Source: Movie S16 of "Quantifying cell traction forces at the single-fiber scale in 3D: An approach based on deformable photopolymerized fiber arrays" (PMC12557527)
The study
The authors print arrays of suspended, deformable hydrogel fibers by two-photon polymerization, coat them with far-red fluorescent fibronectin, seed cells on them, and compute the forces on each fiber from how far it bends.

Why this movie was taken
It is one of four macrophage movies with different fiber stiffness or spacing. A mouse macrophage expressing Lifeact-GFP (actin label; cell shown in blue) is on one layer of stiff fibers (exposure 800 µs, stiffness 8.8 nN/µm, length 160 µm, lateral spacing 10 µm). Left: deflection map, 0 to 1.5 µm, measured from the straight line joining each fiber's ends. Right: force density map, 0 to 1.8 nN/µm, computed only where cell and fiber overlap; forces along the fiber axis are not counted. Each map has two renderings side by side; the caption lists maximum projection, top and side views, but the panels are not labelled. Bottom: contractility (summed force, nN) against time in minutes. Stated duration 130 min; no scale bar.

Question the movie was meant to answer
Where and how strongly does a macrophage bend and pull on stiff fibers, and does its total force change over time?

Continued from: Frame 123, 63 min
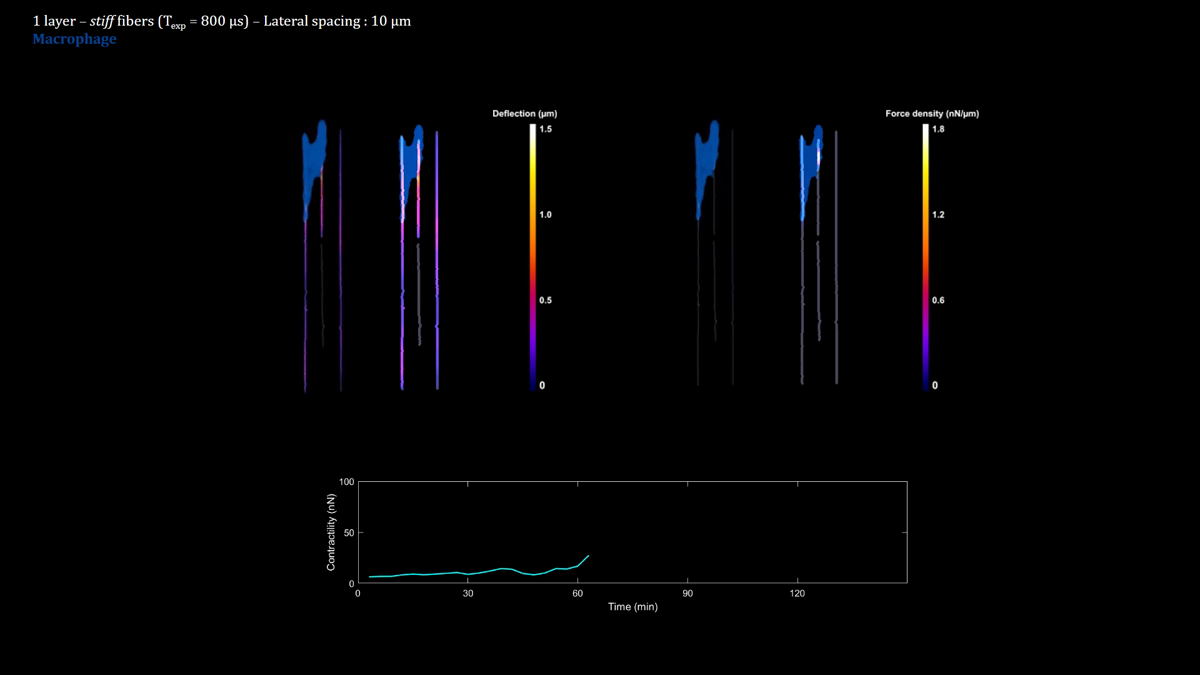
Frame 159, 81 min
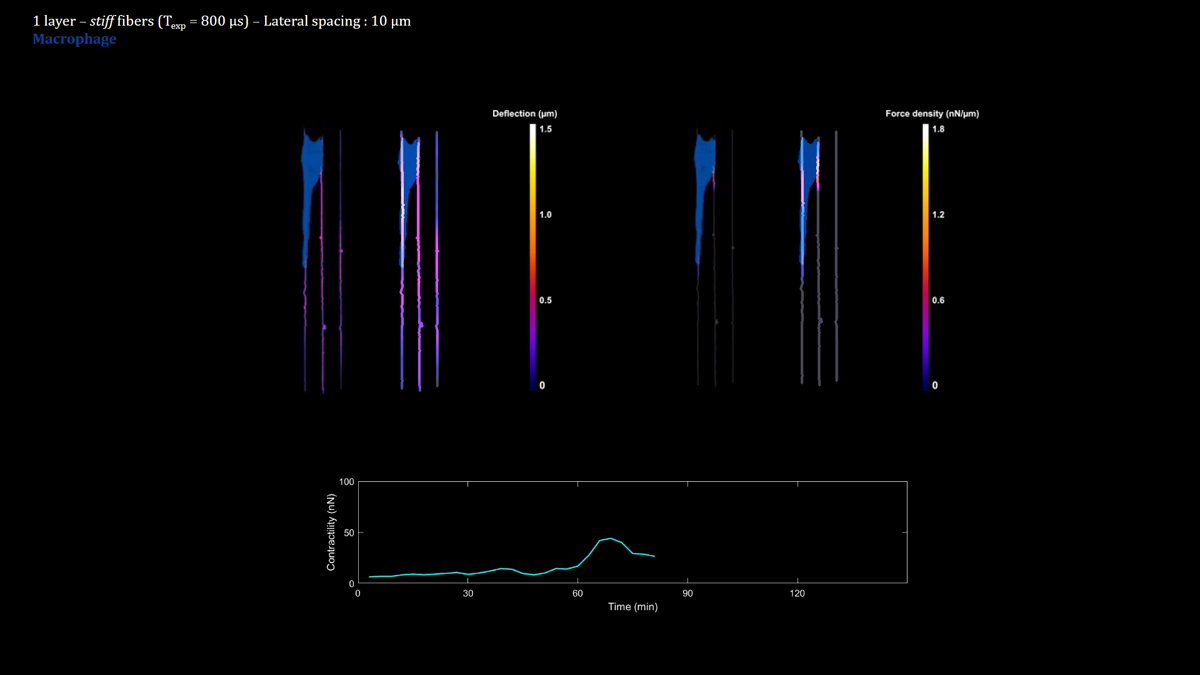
The macrophage pinches the two fibers together while spanning them, and shifts its weight onto the new one. Contractility climbs to about 44 nN at 69 min, falls to about 29 nN by 75 min and eases to 26 nN, still well above its single-fiber level. The pull is inward: at 66–72 min the fibers bow toward each other and sit about 1.4 µm closer beside the bridge than when free. The original fiber, now traced whole, reads about 1 µm beside the cell at 72 min, and the untouched neighbour stays lower. This strengthens the case for real traction and settles my worry that the broken trace created the rise. Relaxation is less certain. The original fiber's map reading falls to nearer 0.5 µm at 81 min, but the fibers still sit about 1.2 µm closer than when free, and part of the drop at 75 min coincides with a broken trace.

On the new fiber, the front advances about 28 µm, half of it in one thin extension between 66 and 69 min. By 66 min the cell has also spread along this fiber to its near end. The old tip holds until about 75 min, then withdraws nearly 10 µm, as does the end on the new fiber. The former front is thus becoming a rear, probably as its adhesions yield to myosin II tension. A small gap near the fork at 66–72 min closes again by 78 min.

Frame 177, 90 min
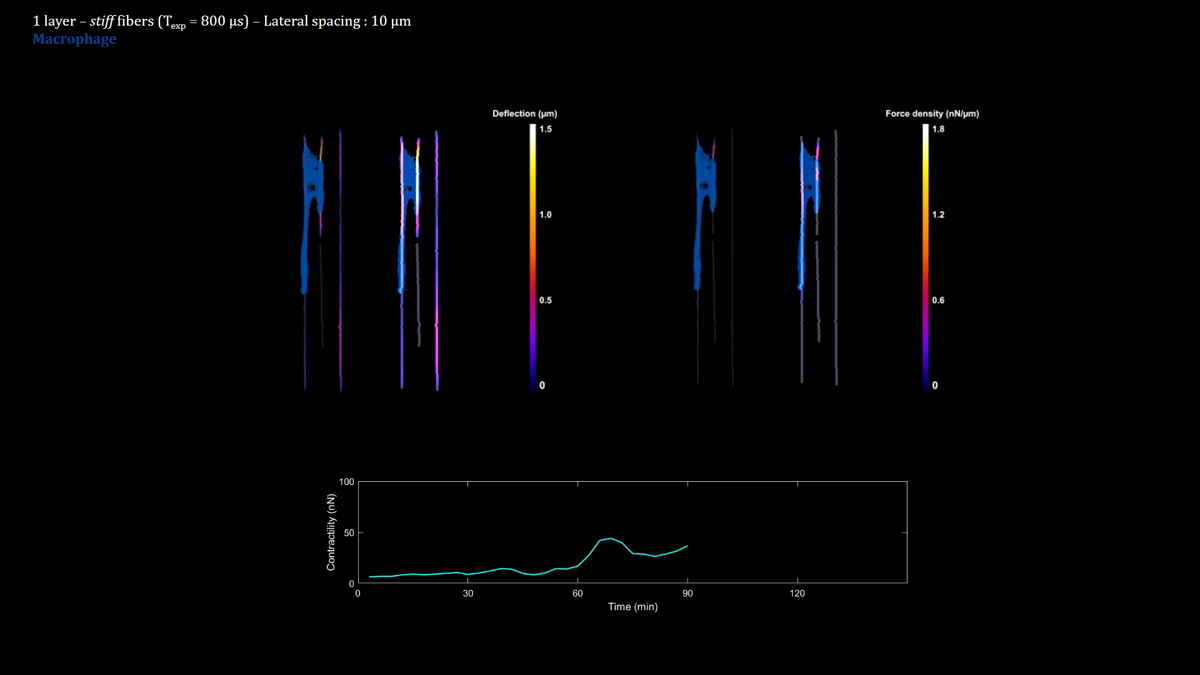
The macrophage is not simply leaving its original fiber, as I suggested; it is crawling along both. Its front on the new fiber gains about 16 µm, mostly between 87 and 90 min, when the body fills a stretch that a faint thin process had already entered. On the original fiber, a second prong advances about 20 µm the same way while the trailing edge there withdraws 12–13 µm. Actin-driven protrusion has probably restarted on this fiber, with new adhesions forming ahead as older ones release. The fork's concave arch fits tension between two anchored fronts.

Contractility climbs from 26 to about 37 nN, consistent with renewed myosin II loading over this longer contact. The size is uncertain: the original fiber's trace fragments from 87 min, and its roughly 1 µm deflection at 90 min comes from a short, isolated piece. The direction is supported independently, because that fiber now bows further toward the new one beside the advancing prong.

A gap about 4 µm wide opens in the bridging body. It may be a real perforation from stretching, or an actin-poor vacuole or nucleus that Lifeact does not fill.

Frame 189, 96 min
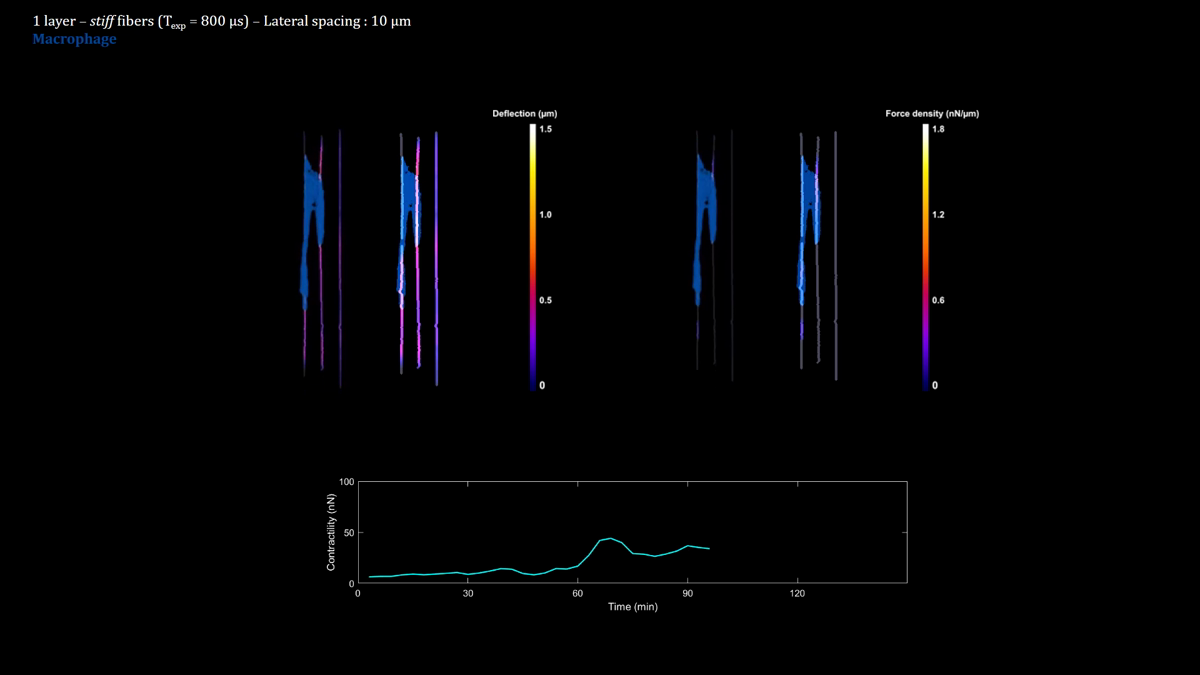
The macrophage is migrating as one unit along both fibers, with protrusion and retraction running together. Its front on the new fiber advances about 9 µm and the prong on the original fiber nearly 20 µm, both faster in the second 3 min. The trailing edge withdraws about 8–10 µm on each. The prong is catching up, so actin polymerization is probably stronger there, while rear adhesions release under myosin II tension on both fibers.

Contractility eases only from about 37 to 34 nN, so the cell moves while keeping most of its load. The original fiber, traced in one piece at 96 min apart from its far end, reads about 0.5–0.6 µm just outside the cell but still bows about 1 µm toward the new fiber underneath it. The 1 µm reading at 90 min was therefore probably real despite its short trace, and the fibers remain drawn together. The new fiber's trace is now broken, so the total remains uncertain.

The bridging body shows two prominent gaps at 93 min, but only one small gap near the fork at 96 min. Such rapid change argues against a nucleus and favours transient perforations or vacuoles.

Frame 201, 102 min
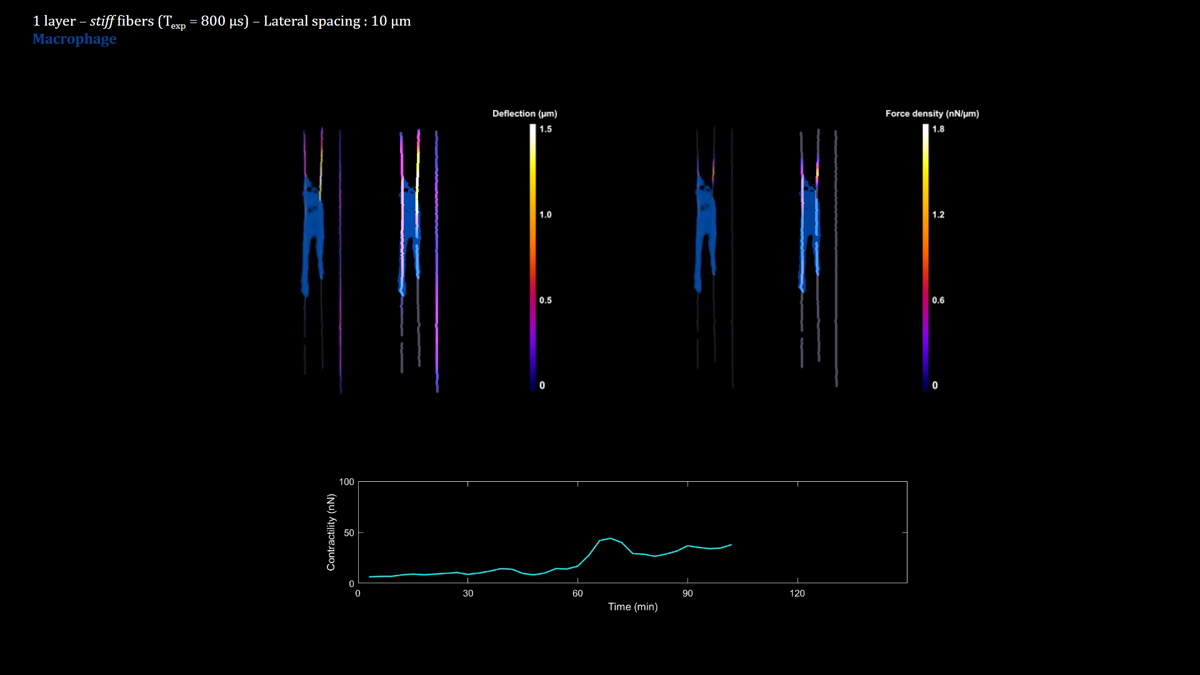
The macrophage compacts while still loading both fibers: its rear comes in first, then its leads converge. In the first 3 min the trailing edge withdraws about 10 µm on the new fiber while that front holds. Over the next 3 min the rear slows, the front pulls back about 7 µm, and the prong on the original fiber jumps about 16 µm. The fork's arch advances with the prong, so actin-driven protrusion has probably shifted to the original fiber while front adhesions slip on the other.

Contractility rises modestly, from about 34 to 38 nN. At 99 min the original fiber, traced whole, already bends by about 1 µm while the untouched neighbour changes little. It bows slightly toward the new fiber, which supports inward pulling under myosin II tension. At 102 min its trace breaks, so the 1.5 µm reading and the force patch just behind the cell's visible edge are less secure; an unrendered retraction tail could still be pulling there.

Gaps in the bridge widen, then shrink or shift, again favouring transient openings or vacuoles.

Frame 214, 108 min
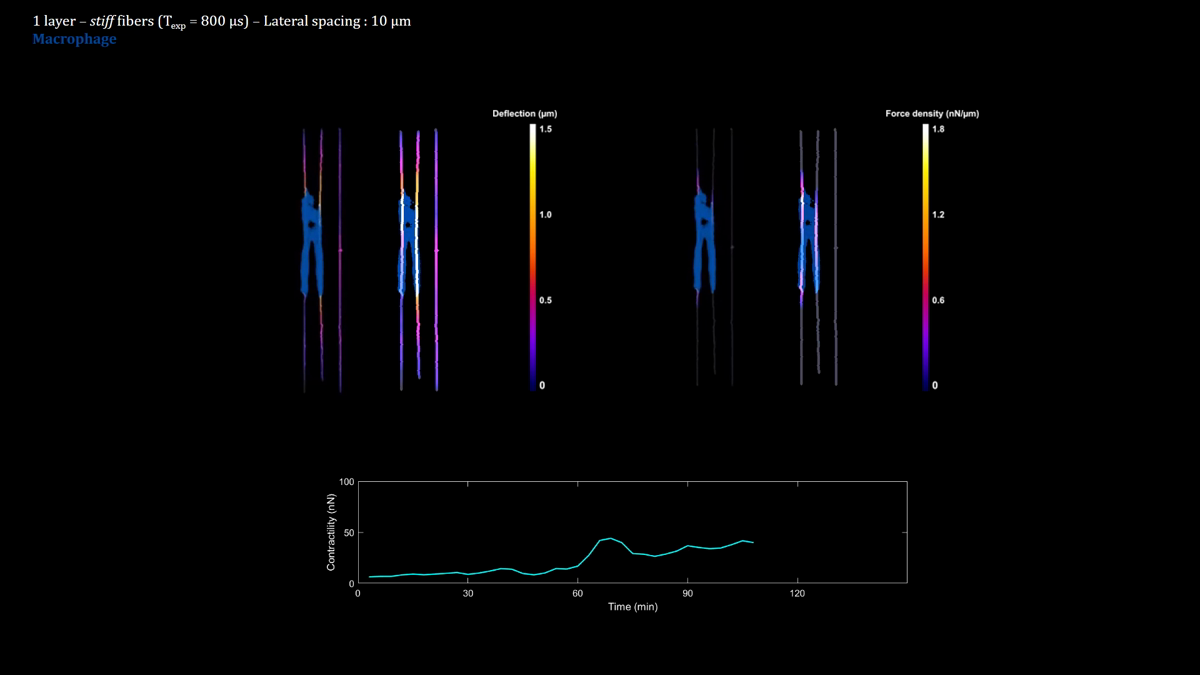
The macrophage evens out its grip on the two fibers and keeps pinching them together. The prong on the original fiber advances about 10 µm, mostly in the first 3 min, and draws level with the front on the new fiber, which barely moves. The trailing edge withdraws about 7 µm. The fork's arch moves little, so the prong extends on its own, probably by actin polymerization on fresh adhesions.

Contractility rises from about 38 to 42 nN, then eases to 40 nN. The inward pull is clearest at 108 min, when both fibers are traced with almost no breaks: the original bows by about 1.2 µm and the new one by about 0.8 µm, each toward the other, while the untouched neighbour stays straight. They sit about 2 µm closer than when free, already so at 102 min, so the pinch is being held rather than started. Myosin II tension across the bridge probably loads both. The strong patch behind the cell's edge at 102 min has largely gone, so it probably owed much to that broken trace.

A rounded gap persists in the bridge, making a lasting vacuole, or even the nucleus, harder to exclude than I suggested.

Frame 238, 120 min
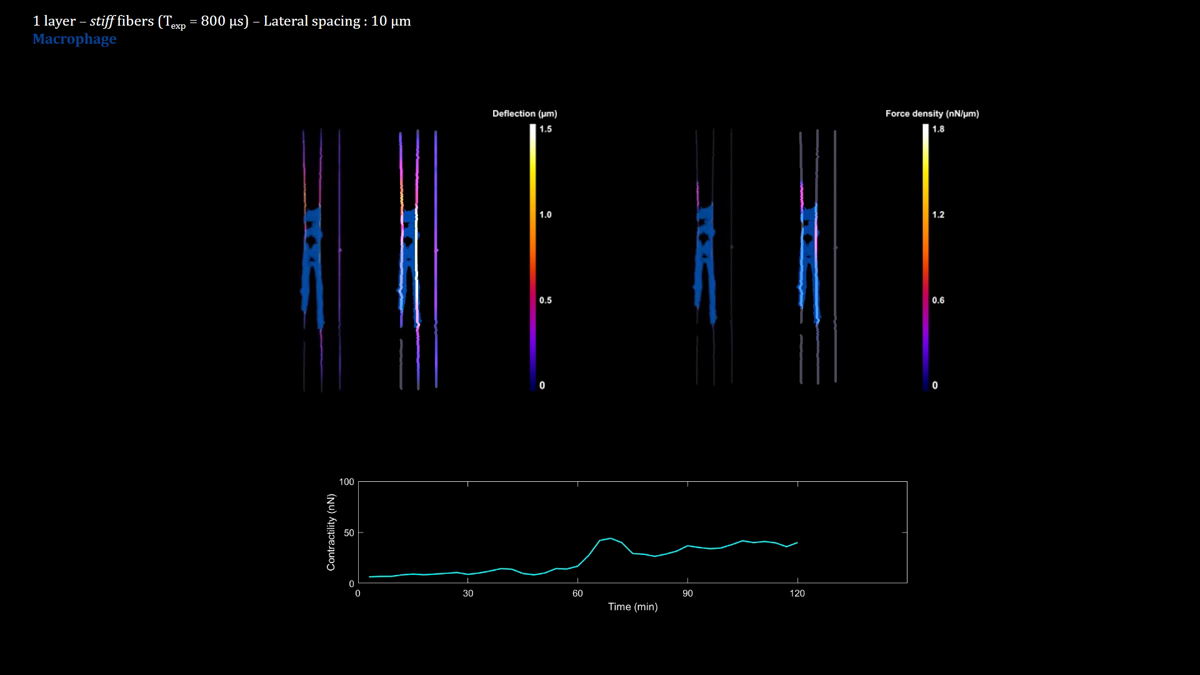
The macrophage crawls forward along both fibers while holding nearly constant tension between them. Its prong on the original fiber leads, gaining about 17 µm in two bursts. The front on the new fiber barely moves until the last 3 min, then advances about 7 µm together with the fork's arch. The rear on the new fiber withdraws about 11 µm. Staggered fronts suggest that actin polymerization and adhesion turnover run semi-independently on each fiber.

Contractility stays near 40 nN, apart from a brief dip to about 36 nN as the new fiber's trace breaks. At 114 min, with whole traces, both gripped fibers still read about 1.5 µm and the untouched one far less, supporting sustained myosin II-driven pinching.

A force patch persists on the new fiber behind the cell's visible rear, even while the trace is whole, making an unrendered retraction tail more plausible there.

The bridge becomes ladder-like. Its main gap stays almost in place from 111 min as the cell advances, favouring openings between anchored strands over a carried nucleus.

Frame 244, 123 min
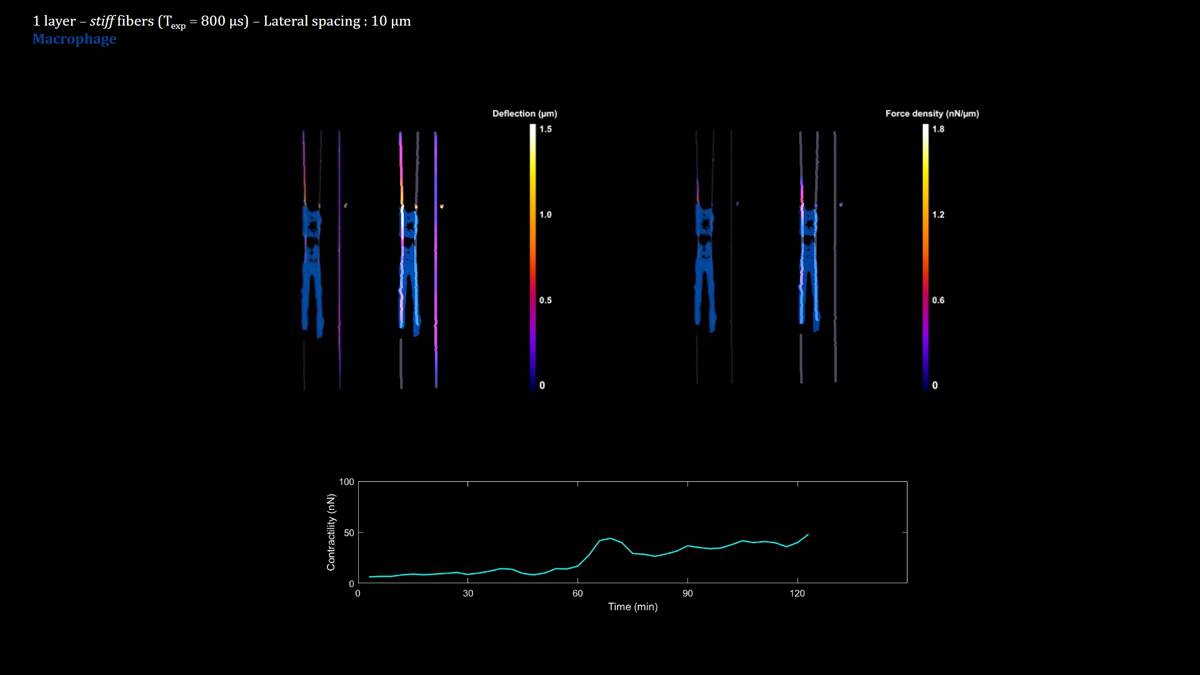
The macrophage stretches: both fronts advance while the rear stays put, and the bridge between the fibers tears or thins open. The front on the new fiber gains about 10 µm and its partner on the original fiber about 5 µm, so the lagging front is catching up. The fork's arch moves about 5 µm. Actin polymerization probably drives the fronts while rear adhesions resist myosin II tension.

The two main gaps widen almost in place, and one now reaches both fibers, leaving a rear bridge nearly separate from the body. This strengthens the reading of openings between anchored strands, although thin, unrendered connections probably remain.

Contractility jumps from about 40 to 48 nN, its highest so far. A stronger force patch at the rear on the new fiber fits greater load there, and the fibers sit roughly 0.5 µm closer together beside the bridge than at 120 min, so some added inward pull is likely. The value itself is insecure: the original fiber's trace breaks up and loses its high reading although it still bows inward, the untouched neighbour's deflection rises slightly, and a stray detected fragment carries values.

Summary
The macrophage moves by actin-driven protrusion, fibronectin adhesion and rear retraction, while each fiber's bending reports only its sideways pull. Myosin II and integrin roles are inferred, since only F-actin is labelled. In other work, macrophages on flat fibronectin also advance by coordinated front protrusion and rear retraction, and blocking myosin II slowed them only at the highest dose [PMC10881148].

From 3 to 54 min the cell crawled along one fiber, briefly touching neighbours at 24–27 and 36–39 min. From 42 min its front reached the edge of the imaged volume just beyond the fiber's end, so whether it stalled or spread onto the support is unknown. Contractility stayed at roughly 6–15 nN.

After 54 min it spread onto a neighbour and headed back along it. Contractility rose as this contact grew, peaked near 44 nN at 69 min, then eased to 26 nN by 81 min. The former front partly withdrew, but from 87–90 min a new prong advanced on the original fiber, so the cell travelled along both. At 96–120 min total force was mostly 34–42 nN, and the bridge became ladder-like. By 123 min an opening nearly separated the rear bridge from the body, with contractility reading 48 nN.

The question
Partly answered. Sideways pulling is weak on one fiber (27, 54 min) and several-fold stronger when the cell spans two, so total force clearly changes. The added fiber contributes to the sum, but inward movement of both fibers shows that the rise is not just counting. The clearest location is the bridged region. There the gripped fibers sit about 1 µm closer than when free at 63 min, 1.4 µm at 66–72 min and 2 µm at 102–120 min, while the untouched one stays nearly straight. The pinch eased little between 69 and 81 min although contractility fell by about 40%, so that relaxation is uncertain. Force does not simply track migration, because crawling on one fiber needed little. Exact values are uncertain: traces break, including at 123 min, untouched fibers show background deflection, and axial pulling and any pull on the support are uncounted.

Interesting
1. Brief touches added little clear force, whereas force rose strongly only several minutes after the lasting contact formed. This could mean that adhesions must mature, or that contact must spread, before strong pulling. Confidence is moderate, from one cell. Imaging paxillin and myosin II with faster sampling, with and without blebbistatin, would test it.

2. The two fronts advanced at different times while total force stayed near 40 nN and the fibers stayed equally pinched (108–120 min). Protrusion may be controlled locally on each fiber while shared tension couples them. Confidence is moderate for the staggering and low for the mechanism. Local photoactivation of Rac at one front, while tracking the other, would test coupling.

3. Openings in the bridge widened and stayed nearly in place as the cell advanced (111–123 min). They could be tension-driven perforations between anchored strands, though vacuoles or unlabelled thin cytoplasm remain possible. Confidence is low to moderate. A membrane dye with a nuclear marker would distinguish these, and laser-cutting a strand would test its tension.

